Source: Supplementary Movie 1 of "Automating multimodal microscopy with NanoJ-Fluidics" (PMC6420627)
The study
The authors build a computer-controlled Lego syringe-pump system that exchanges liquids on the microscope stage, so the same cells can be filmed live, then fixed, stained and re-imaged.

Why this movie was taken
It pairs live and fixed views of focal adhesion proteins in cells approaching division. hTERT-RPE1 cells stably expressing zyxin-GFP were held in G2 with a CDK1 inhibitor (RO-3306), released by washout, and imaged every 3 min (60x objective). Fixative was injected at a moment chosen by eye; cells were then stained. Left: colour-coded time projection of zyxin in a stitched 17 x 17 mosaic (colour bar 0-50 min); the yellow box, which changes position and size, marks the region shown at right. Top right: live zyxin (green, with clock) overlaid with active β1-integrin stained after fixation (white, so not a live signal). Bottom right: fixed cells, DNA blue, actin red, active β1-integrin white. The clock reads 3 min in both the first and last frames, so it appears to restart between regions. The scale bar length is not stated for the movie.

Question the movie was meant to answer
How do cell shape and zyxin distribution behave over time in each region, and how do they compare with active β1-integrin in the same cells after fixation?

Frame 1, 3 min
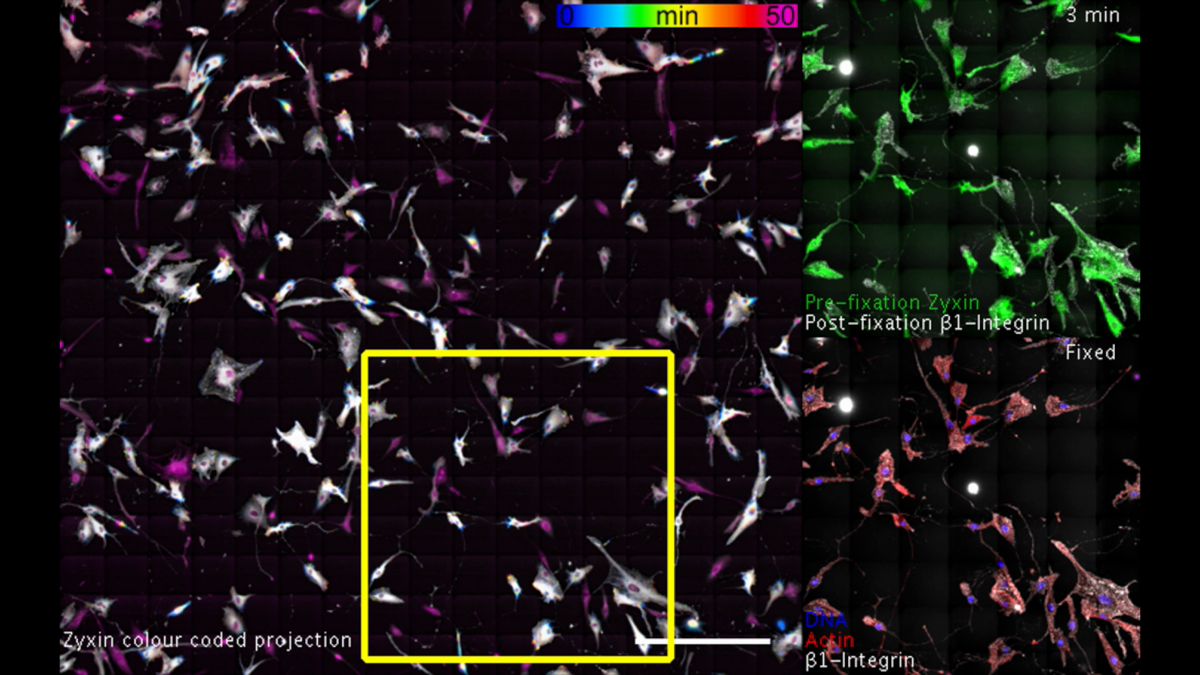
These RPE1 cells are attached and spread, with few signs yet of the rounding that precedes division. Each cell grips the matrix through integrins, which connect via adaptor proteins to actin. Zyxin joins adhesions under actomyosin tension and also binds stress fibres, so zyxin-GFP reports mature, loaded adhesions, while the β1 stain marks integrin in its active conformation. CDK1 inhibition held the cells in G2, and washout lets them proceed toward mitosis. In HeLa cells, focal adhesions are dismantled or shrink at mitotic entry, and zyxin is absent from the small adhesions on retraction fibres that still hold activated integrin and keep the cell attached (PMC9106588). The experiment asks whether the two markers part ways here.

At 3 min, zyxin fills polygonal and spindle-shaped cells, some with long, thin processes, probably trailing tails or retraction fibres. Individual adhesions are not resolved at this scale. Active β1 speckles cell bodies and extends along processes, but it was stained after filming, so β1 without zyxin may mean that a cell moved there later or expresses little zyxin-GFP, not that zyxin has left its adhesions. The fixed cells remain largely spread, with compact nuclei. In the projection, white bodies with coloured tips suggest that many cells stay put while their ends extend or retract.

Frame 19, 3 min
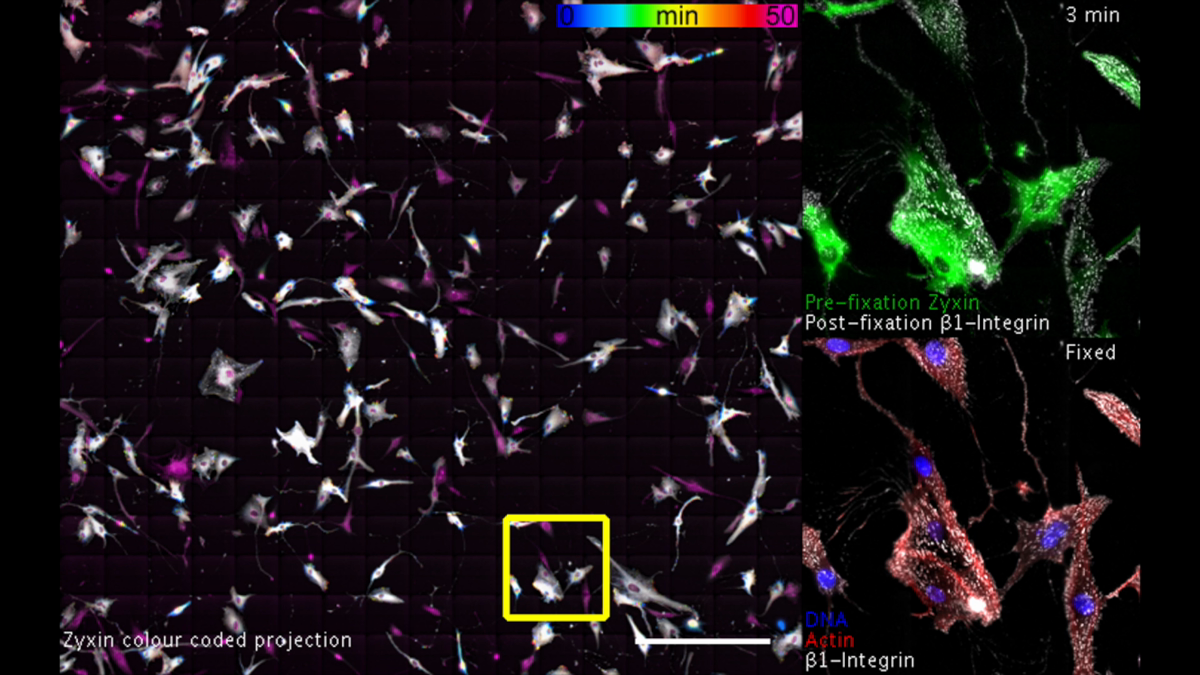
No biological time passes here: the clock stays at 3 min while the view narrows to a few neighbouring cells, so nothing has moved or rounded up yet. What the closer view adds is adhesion structure. Active β1-integrin forms many short, elongated patches, some aligned along the cell body, as expected where integrin clusters connect to actin bundles. It also dots fine fibres fanning out beside the large zyxin-rich mass, probably retraction fibres left on the matrix. Zyxin looks more diffuse, leaving a dark nucleus in that mass, so a cytoplasmic pool probably masks much of its adhesion signal.

The fixed view shows several nuclei in this mass and its upper extension, suggesting adjoining cells or a multinucleate one. Their smooth, oval outlines show no clear chromosome condensation. One elongated neighbour carries abundant β1 but little zyxin, so low zyxin-GFP expression or later arrival remains possible, as does real separation of the markers.

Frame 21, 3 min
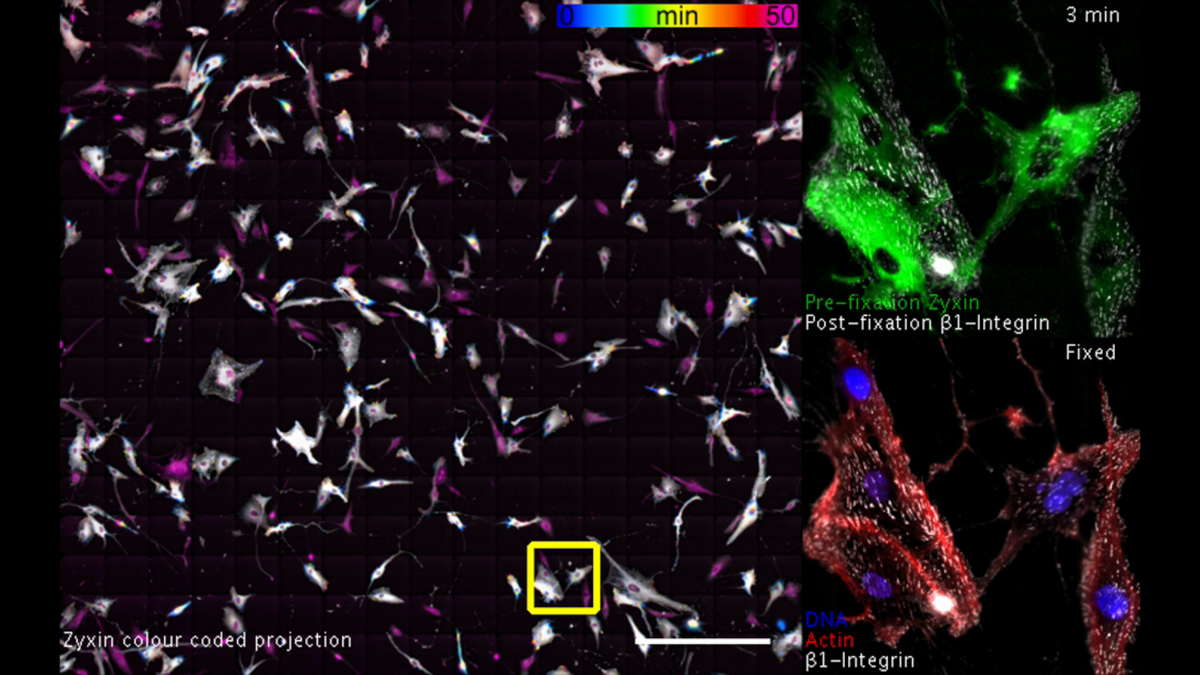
The cells have still made no timed change: the clock stays at 3 min while the view tightens. Zyxin now separates the large mass into at least two closely apposed cells, each with its own nuclear shadow and a dark gap between them, so a single multinucleate cell is less likely than I suggested. In the upper cell, active β1-integrin forms patches mostly aligned along the cell axis, as expected if adhesions align with actomyosin tension.

The elongated neighbour contains dim zyxin that follows its fixed outline, which favours low zyxin-GFP expression over later arrival. The zyxin-bright lower cell has its live nuclear shadow slightly away from its fixed nucleus, suggesting modest movement before fixation, so unmatched zyxin and β1 need not mean molecular separation.

Nearby thin processes contain actin as well as β1, so these are probably cell extensions. A small star-shaped body has zyxin and actin but no visible DNA. After fixation, fine actin threads run from it to processes on both sides, so it is either a fragment caught on them or a swelling still joined to a cell.

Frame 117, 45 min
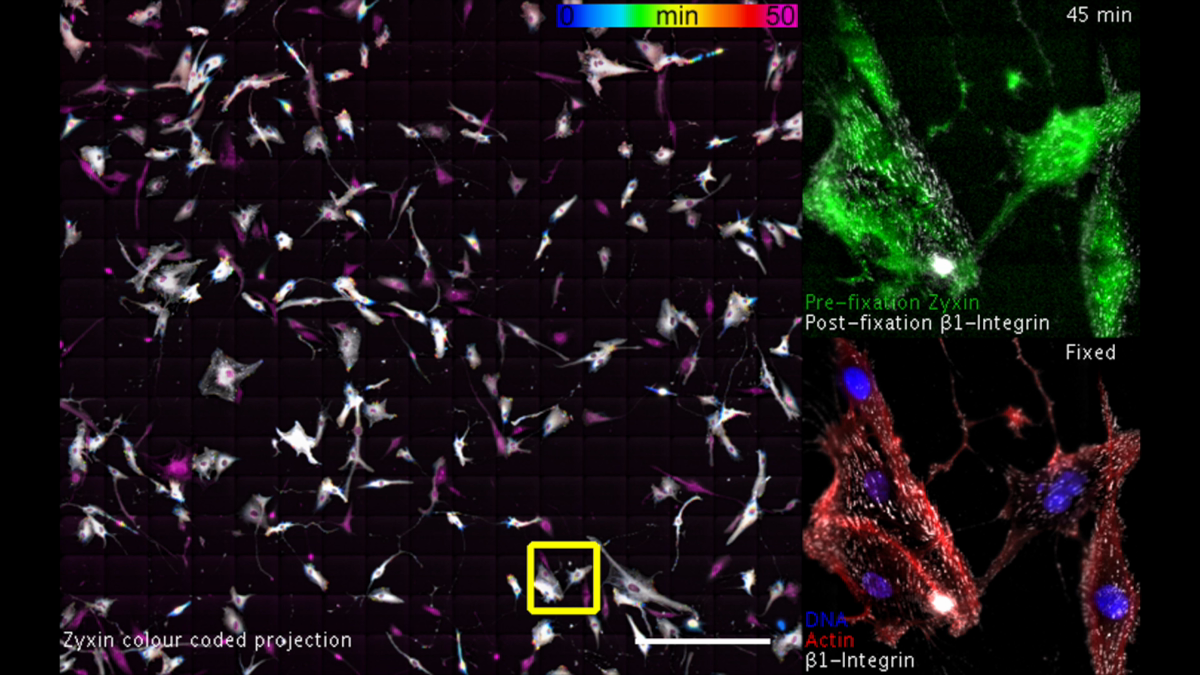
The cells stay attached and spread from 3 to 42 min, with only modest remodelling and no mitotic rounding. The star-shaped cell draws in part of its free side, and its body becomes more compact while a long tail still anchors it. In the zyxin-bright lower cell, the nuclear shadow shifts toward the fixed nucleus by about 30 min, supporting the small movement inferred earlier.

Zyxin then changes within a single 3 min step, between 42 and 45 min: the bright cell fades, nuclear shadows fill in, and the faint elongated neighbour and upper extension brighten several-fold in place, to about the level of the cell that had far outshone them. Adhesion turnover would hardly do this in several cells at once while the background also rises. Contrast rescaling could lift the dim cells but could not by itself level or reverse their ranking, so the bright cell probably lost GFP signal, most likely as the fixative arrived. That would also explain cells elsewhere that register only late in the projection. The fading is therefore not evidence of adhesion disassembly. Those neighbours were already there, supporting low expression over late arrival.

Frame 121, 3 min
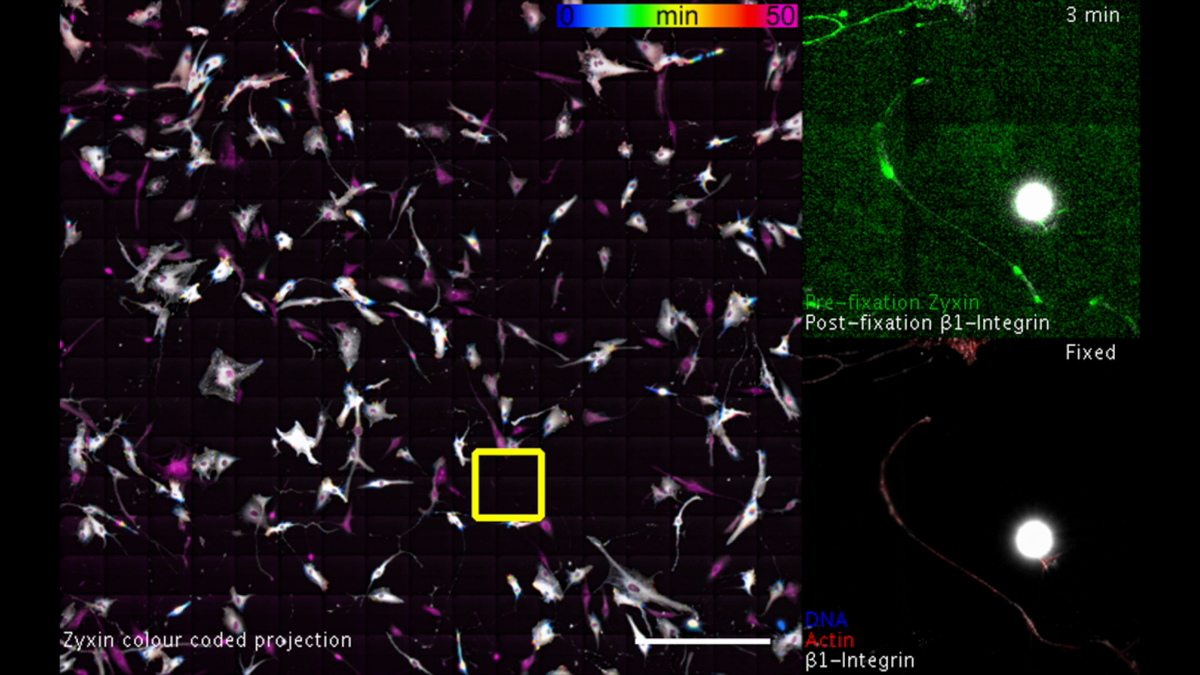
The movie moves to a sparse region and its clock restarts, so this is a new set of structures rather than the later fate of the previous cells. Here cells have extended long, thin processes well away from any cell body. One curved process carries zyxin in a few swellings joined by a faint thread, and no nucleus is visible along it. It is probably a trailing tail or retraction fibre, or a piece left by a migrating cell.

After fixation, actin and active β1-integrin trace nearly the same curve, so much of its path persisted, probably held by integrin attachments. The swellings look less distinct in the actin stain. They may be pockets of cytoplasm containing zyxin-GFP rather than loaded adhesions, or they may have moved before fixation.

The saturated β1 sphere has little matching zyxin and no visible DNA, though glare could hide a nucleus. An antibody aggregate or debris is likelier than a mitotically rounded cell.

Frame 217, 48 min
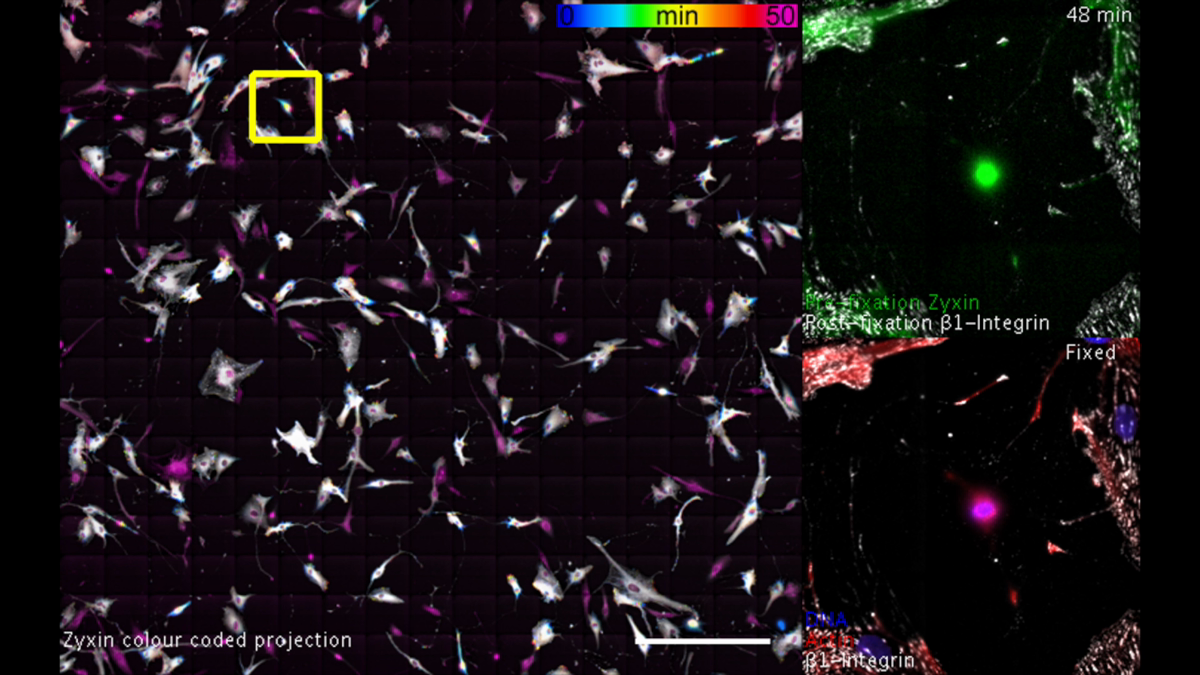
In a new region, one zyxin-bright cell has rounded up, the first clear case in this movie. At that region's 3 min the cell was spread, with two long extensions and a dark nuclear shadow. Its outline shrinks by roughly 40% between 12 and 18 min, then more slowly until it is a near-sphere at 30-33 min, leaving faint tails. From then to 42 min the outline hardly changes. The apparent swelling at 45 min and shrinkage at 48 min follow shared brightness changes that also affect spread neighbours, and the last probably reflects fixation. Its neighbours stay spread.

This fits mitotic entry after washout: in other cells, CDK1-cyclin B1 triggers loss of the integrin activator kindlin and so weakens adhesions (PMC9106588), while cortical actomyosin tension rounds the cell. The nuclear shadow fills in between 12 and 21 min, while the body is still tapered. That fits envelope breakdown, but the body is thickening at the same time and could hide the shadow. The fixed sphere holds actin and compact DNA, with no resolved chromosomes or cleavage, so death or detachment remains possible.

Zyxin's brightness in the sphere probably reflects concentrated cytoplasm, not stronger adhesion. Actin remnants and sparse β1 spots lie within the old footprint, more than on the bare matrix around it, but β1 does not trace it continuously, so persistent integrin tethering is only weakly supported here.

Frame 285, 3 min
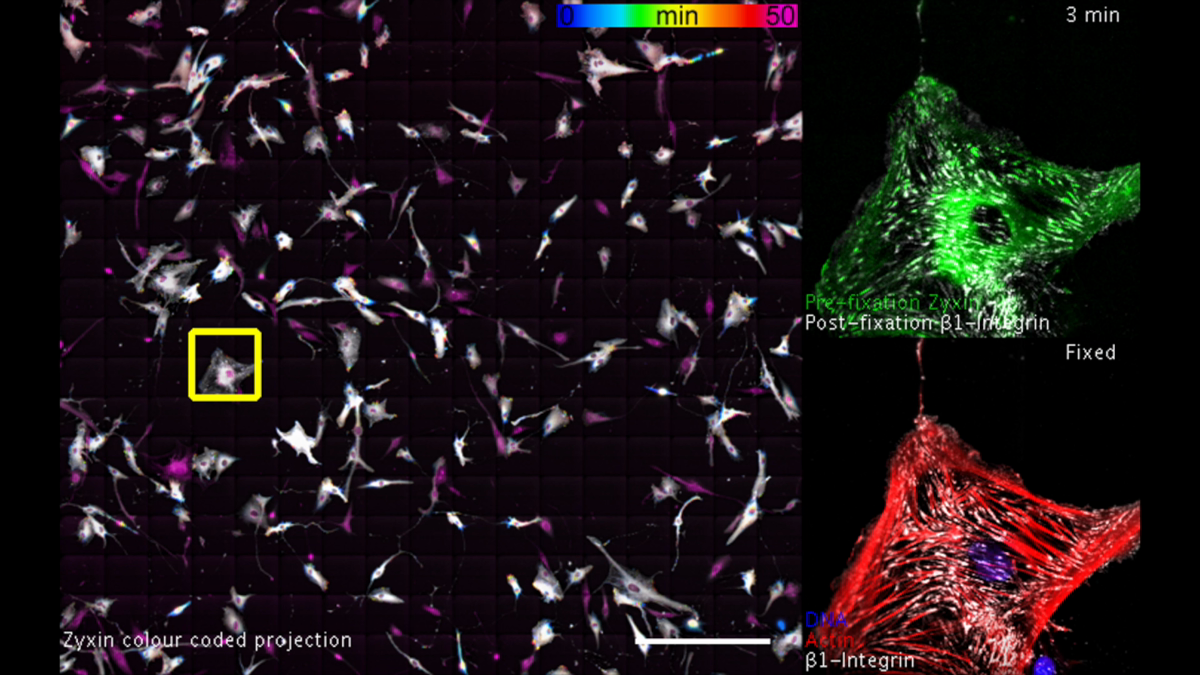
This large RPE1 cell is strongly anchored and under tension at the start of its region's clock, in contrast to the rounding cell. Zyxin lies in many elongated, aligned streaks, which fits adhesions loaded by actomyosin. After fixation, thick stress fibres cross the cell and line its inward-curved edges, with active β1 streaks running alongside. The outline and nucleus nearly match before and after fixation, so the cell probably stayed spread with little net displacement. It has either not entered mitosis or cannot yet do so.

Zyxin and β1 do not overlap everywhere. The central β1-rich streaks may be fibrillar adhesions, which in other cells hold active β1 but little zyxin, though turnover before fixation could also separate them.

The previous region's footage simply replayed, so its cell did not respread. In the region shown next, a dim cell was spread at 3 min, but a compact, actin-rich body with DNA lies near its position after fixation, probably a second rounding.

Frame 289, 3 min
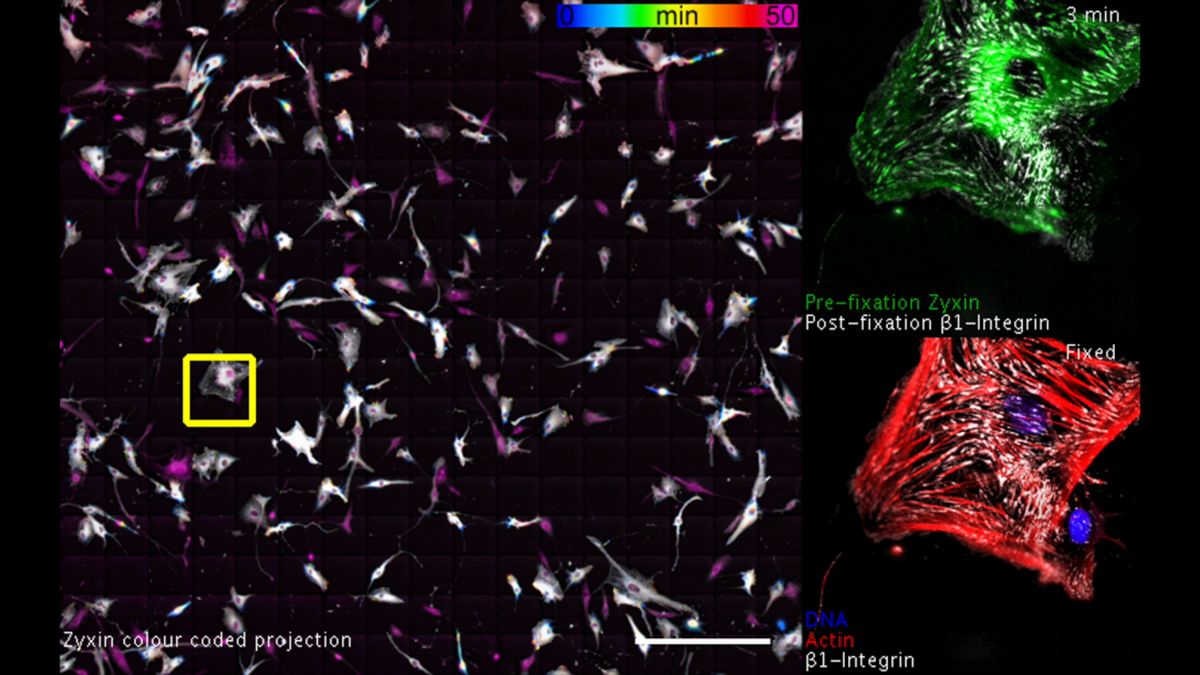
No biological time passes, since the clock stays at 3 min and the view only slides down the same anchored cell. Its lower half shows how it holds tension: a thick, inward-curved actin bundle spans two corners, while stress fibres fan into the far corner, where zyxin forms many streaks. This fits a contractile cell pulling on peripheral, loaded adhesions.

Beneath and beside the nucleus, by contrast, active β1 forms a dense field with little matching zyxin, strengthening the fibrillar-adhesion reading, although the two signals still come from different times. At the near corner, β1 and actin continue past most of the zyxin, so the cell probably extended there before fixation, or that tip holds little zyxin.

A second nucleus, oval and brightly stained, lies just outside the edge with faint, thin actin processes and almost no zyxin at 3 min. It probably belongs to a low-expressing neighbour or one that arrived later; a dying cell is also possible.

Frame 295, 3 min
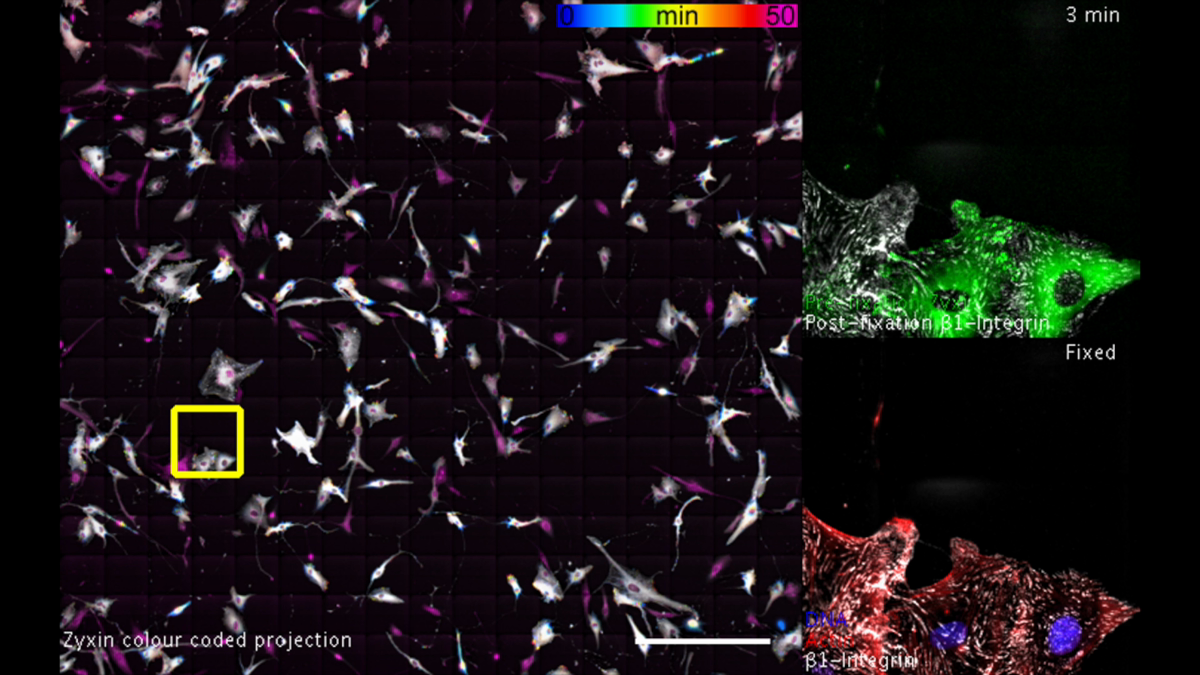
No biological time passes: the clock stays at 3 min while the view slides to a contacting group of cells. Even here, zyxin-GFP levels differ sharply between neighbours. One cell has abundant actin and dense active β1-integrin patches but almost no zyxin. It appears mainly late in the projection, like the dim cells that brightened in place earlier, so it is probably a low expressor that has not lost zyxin from its adhesions.

Beside it, zyxin surrounds two nuclear shadows that nearly match the fixed nuclei, so this pair, or one binucleate cell, stayed put. Its zyxin is mostly diffuse with some streaks, while many short β1 patches cover the footprint and thick stress fibres are few. Compared with the large anchored cell, this suggests less tension on adhesions, with no rounding.

An isolated thin process has a swelling at the same place in live zyxin and fixed actin, so here at least the swelling persisted, probably along an attached tail.

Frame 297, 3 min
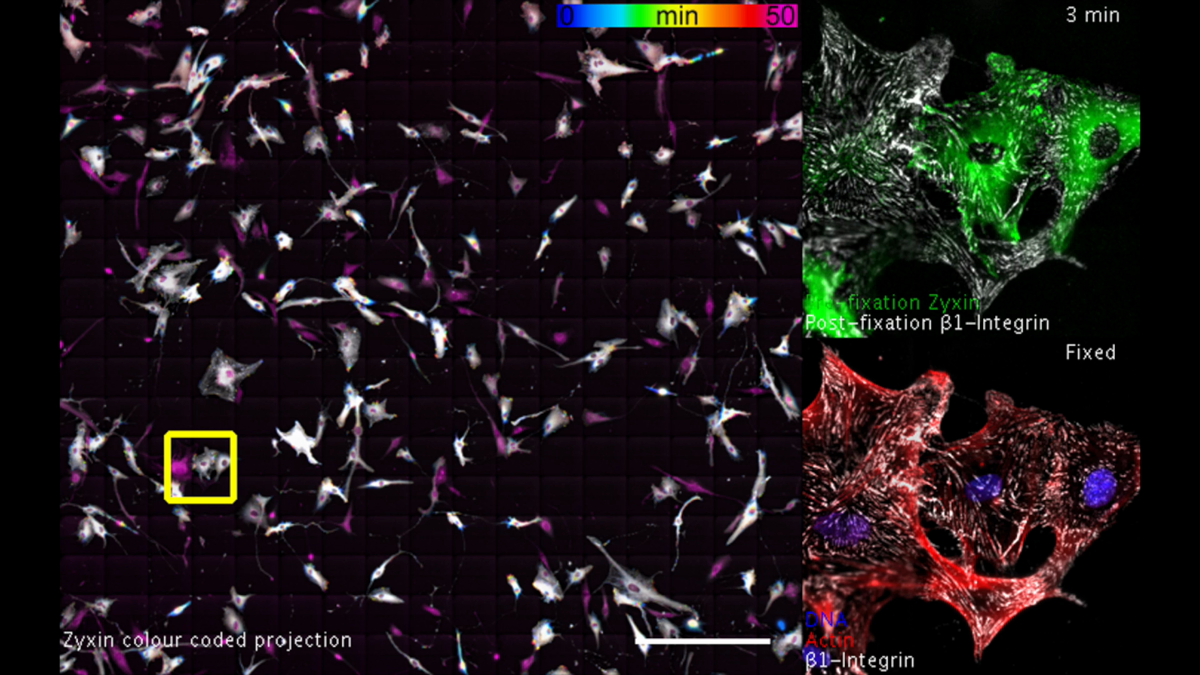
No biological time passes: the clock stays at 3 min while the view slides across the same contacting group. More of the low-expressing cell now shows, including its oval fixed nucleus, and faint zyxin streaks lie among its radiating active β1-integrin patches. That supports low zyxin-GFP expression, with zyxin still in at least some adhesions.

The group probably carries much of its tension along its free lower border, where thick actin bundles line inward-curved edges and converge on a pointed corner. β1 patches run along these bundles. Zyxin is sparse there at 3 min, so the strip may belong to the low expressor or have formed before fixation.

The two zyxin-rich nuclei probably belong to separate cells, since zyxin dims between them and their lower extensions are split by a gap. One extension contains long, aligned zyxin streaks, so my reading of low tension was too general: loading seems local. Neither cell shows rounding.

